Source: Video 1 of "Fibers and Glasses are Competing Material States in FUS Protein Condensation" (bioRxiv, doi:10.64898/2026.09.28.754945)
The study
The authors use purified wild-type FUS protein tagged with mGFP, in vitro with no cells, to study how amyloid-like fibers grow when protein condensates are present. FUS separates into dense, initially liquid-like droplets (condensates) and a surrounding dilute phase. Fragments of preformed FUS fibers, called seeds, are added to start fiber growth without waiting for spontaneous nucleation.

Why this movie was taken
It is the basic observation of a liquid-like condensate after seeds are added. Confocal fluorescence images show a cross-section of a single condensate. Three panels, left to right: FUS-mGFP (green), Proteostat (white; a dye that fluoresces when intercalated into cross-beta-sheet structures, used to locate fibers), and the two merged. Images were taken every 20 min; the printed clock runs from 0 to 100 min, presumably time since seed addition. The file has 30 frames but only about 6 distinct images, so many frames are repeats. Scale bar 5 µm.

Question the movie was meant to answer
After seeds are added, does fiber signal appear, when and where relative to the condensate, and does the condensate itself change?

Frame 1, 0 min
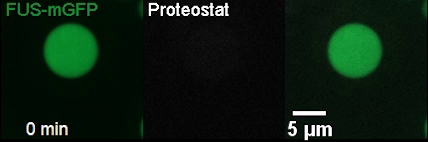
FUS is an RNA-binding protein whose disordered, tyrosine-rich low-complexity domain and arginine-rich regions make many weak, short-lived contacts. Above a saturation concentration, these contacts hold the protein in a dense liquid that coexists with a dilute phase, and molecules exchange between the two. In other work, the same low-complexity domain can also lock into cross-beta fibers, a more stable state linked to ALS and frontotemporal dementia. Spontaneous nucleation of such fibers is slow, so the added seeds supply ready-made ends that can template incoming FUS. The experiment asks where that growth occurs (inside the condensate, at its interface or in the dilute phase) and whether the condensate pays for it in material.

At 0 min the FUS is still in its liquid-like state. The condensate is a smooth circle about 8 µm across, as expected when surface tension rounds a fluid, and FUS-mGFP fills it evenly, far above the faint surroundings. Proteostat shows at most a barely perceptible haze over the droplet, probably weak background from dye in the dense phase, with no rim, spots or filaments. Any seeds present are therefore too small or too sparse to detect, and roundness alone cannot prove fluidity.

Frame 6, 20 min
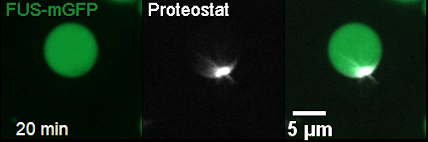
FUS is now assembling into cross-beta fibers, starting from one site at the condensate's edge. Within 20 min, Proteostat has gone from no structure to an intense focus about 2 µm long at the interface. Fine strands fan from it a few micrometres into the dense phase, signal spreads along the adjoining rim, and short spikes project into the dilute phase, the clearest about 2 µm long with fainter ones reaching perhaps 3 µm.

A single origin favours templating by a seed, or a cluster of seeds, caught at the surface over spontaneous nucleation throughout the droplet. Some of the core could still be adsorbed seed material, since the landing was not captured. The outward spikes suggest that fibers can also extend where FUS is scarce, although whether their FUS comes from the dilute phase or the droplet is unresolved.

The condensate keeps its size and near-circular outline, so fibers have not yet detectably drained or deformed it. FUS-mGFP is even across most of the droplet but has dipped by about 10% in a patch beside the Proteostat core, a patch that was absent at 0 min. The core is therefore a change in structure without extra FUS-mGFP. Fibers may displace liquid FUS or exclude the tagged protein there, or dense dye may quench mGFP.

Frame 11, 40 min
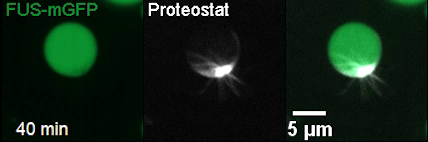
FUS fibers keep growing from the same surface site, elongating both inside and outside the condensate. The Proteostat-bright core has enlarged only modestly, but the outward spikes have become an aster of at least four, the longest about 4 µm. Within the dense phase, strands now fan several micrometres toward the far side, and a faint line of signal climbs one flank of the interface, joined to the core and ending roughly 110° around the droplet from it.

No second origin appears, which strengthens the case for templated elongation or branching from the original seed cluster. The rim signal probably reflects fibers bending along the surface or growing preferentially there, though surface nucleation could also contribute.

The condensate's diameter is within about 2% of its starting value, but its outline now bulges outward by 0.2 to 0.3 µm at the core, with slightly straightened flanks. Growing fibers may be pushing or stiffening the surface there. FUS-mGFP remains locally dimmer beside the core and even elsewhere. The spikes are not clearly visible in FUS-mGFP, so they probably contain little FUS compared with the dense phase. The droplet could supply them, directly or by replenishing the dilute phase, without much measurable shrinkage.

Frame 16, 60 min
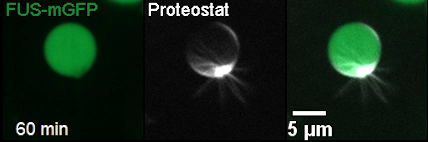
FUS fibers are now extending along the condensate's interface as well as inward and outward. The clearest gain is a Proteostat-bright arc that runs up one flank and stops about 25° short of the pole opposite the core. Its leading end has advanced roughly 3 µm along the surface in 20 min. The arc is brightest well away from the core but joins it through a dimmer stretch of rim that was already lined at 40 min, so fibers from the original site probably run along the surface. Surface tension may bend growing fibers along the boundary, since none visibly pierces the far side. Secondary nucleation at the interface remains possible. The other flank has hardly advanced, so the spread is lopsided, perhaps reflecting the direction in which the first fibers pointed.

Inside, the fan near the core brightens and new faint strands cross the dense phase. Outside, the longest spike gains 1 to 2 µm, to between 5 and 6 µm, and another faint one appears, so elongation continues in the dilute phase. The base of one spike is now just traceable in FUS-mGFP, an early hint that the tagged protein is present along it.

The bulge beside the core has sharpened into a small nub. Fibers may be pushing or anchoring the surface there, or dense phase may be wetting the bundle's base. FUS-mGFP stays dimmer next to the core and even elsewhere. The droplet's diameter away from the core is about 3 to 4% below its starting value, a first sign that it may be losing material, though a small focus change could mimic this.

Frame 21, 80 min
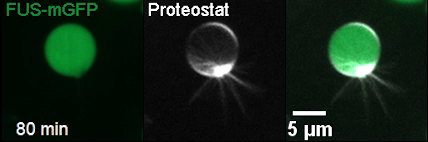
FUS fibers are now wrapping most of the condensate's interface while elongating outward without any sign of slowing. The Proteostat arc on the side away from the core has brightened and passed the opposite pole, and faint signal continues down the other side, nearly closing the ring. The arc remains brighter than the rim linking it to the core. Besides fibers creeping along the surface, I would therefore consider fibers that cross the interior, meet the far boundary and bend along it. Still, none visibly protrudes there, suggesting that interfacial tension confines them.

Outside, the main spikes gain roughly 1 to 2 µm and the longest reach about 7 µm, some gently curved as slender, flexible fibers would be. The same spike that was faintly traceable at 60 min again shows a short thread of FUS-mGFP at its base. Sustained growth fits a condensate that buffers dilute FUS near saturation, replacing what the tips consume, but this movie cannot trace that flux.

The condensate is shrinking gradually: away from the core its diameter is now about 7.7 µm, some 5% below the start. Its FUS-mGFP stays almost as bright, as expected if a liquid loses volume while keeping its density, although one optical section could also shrink through a focus change. The nub persists, so deformation stays confined to the fiber origin.

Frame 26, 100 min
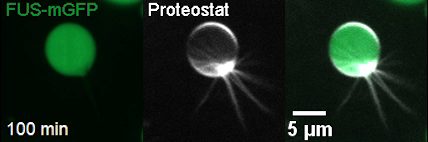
FUS fibers are still gaining cross-beta material, and one outward fiber now carries FUS-mGFP that can be followed along most of its length. The thread follows the brightest spike, the same one that showed a trace at its base before, and supports FUS incorporation. The longest spikes reach about 9 µm or slightly more, roughly 2 µm beyond their previous length, and several look thicker or brighter. Lateral addition or bundling could explain this, as could fibers tilting into the confocal plane, which would also exaggerate the elongation.

The core, the spikes and the opposite arc have all shifted around the droplet in the same sense, the core and spikes by about 10°, suggesting that the fiber-bearing condensate rotated slightly. Some apparent advance of the arc is therefore rotation, but its far end has moved about three times as far and it has brightened, so surface growth continues. Dim flanks still separate it from the core. Proteostat haze across the middle of the droplet has also risen, which could be fine fibers inside or light from fibers above and below the plane.

FUS-mGFP remains dimmer beside the core, where the outline has become angular and drawn out toward the outward bundle, perhaps because fibers displace or convert the liquid and pull on its surface. The droplet is now about 8 µm long through the core but only about 7.4 µm across, and its sectional area is down by about 10% from 0 min. Over 100 min, fiber growth has reshaped the seeded site while the rest of the condensate stays round and evenly filled but slowly shrinks.

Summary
FUS held in a liquid-like condensate supplies a dense pool of protein, and seeds provide ends that template its conversion into cross-beta fibers. At 0 min the condensate was smooth, round and about 8 µm across, without Proteostat structure. By 20 min an intense Proteostat core had formed at one interfacial site, with strands fanning inward and short spikes reaching 2 to 3 µm outward, and FUS-mGFP had dipped by about 10% beside it. At 40 to 60 min the same site gave rise to longer spikes, interior strands and an arc whose end advanced about 3 µm along the interface in 20 min. By 80 min the arc had passed the far pole and fibers lined most of the rim. By 100 min the longest outward fibers reached about 9 µm, averaging roughly 0.09 µm/min without slowing, and one carried FUS-mGFP, faintly traceable at its base from 60 min. The condensate stayed mostly round and evenly filled, but bulged at the core from 40 min, was angular there by 100 min, and gradually lost about 10% of its sectional area. Probably a seed started growth, and both phases let fibers elongate.

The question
The movie answers this largely. Fiber signal clearly appears: it is absent at 0 min and present at 20 min, beginning at one interfacial site. Later frames show growth inside, along the interface and out into the dilute phase. The condensate changes shape and FUS-mGFP brightness only near the core, but it also shrinks: away from the core its diameter falls from about 8.1 to 7.5 µm, step by step from 40 min. If the section stayed at the equator, this is a real loss of volume; one optical section cannot exclude a focus change. The movie does not show seed arrival, fluidity, the source of the added FUS, or, without an unseeded control, that seeds were required.

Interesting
First, fibers line the far interface yet visibly protrude only near the core, and they spread mainly up one flank. Interfacial tension may bend interior fibers along the boundary, or the surface may promote growth. In unseeded droplets, beta-rich material also forms first at the surface for FUS (PMC11288893) and for the hnRNPA1 low-complexity domain (PMC10533390), so the surface may be favourable in itself. The confinement is fairly clear in this plane; its cause is uncertain. Three-dimensional imaging at shorter intervals, with interfacial tension varied by salt, could distinguish these.

Second, outward fibers lengthen for 80 min in FUS-poor surroundings while the condensate shrinks. The condensate may dissolve slowly to replace dilute FUS that the tips consume. Two companion movies of the same study fit this: a bleached mark on one fiber stays put beside its condensate while the fiber extends by roughly 14 µm beyond it, as expected for addition at the outer tip, and a condensate without fibers shrinks steadily near a fiber-bearing one. For this droplet the route remains an inference. Comparing shrinkage with an unseeded droplet imaged the same way, or photoactivating FUS inside the condensate, would test it.

Third, FUS-mGFP is dimmer beside the core from 20 min, while a thread of it follows one outward fiber. Fibers may exclude liquid FUS or its bulky tag, or dense Proteostat may quench mGFP, while the thread could be fiber or wetting dense phase. I am confident of the dimming and of the thread at 100 min, less of their causes. Imaging without the dye, alternative FUS labels and local photobleaching recovery could separate these possibilities.

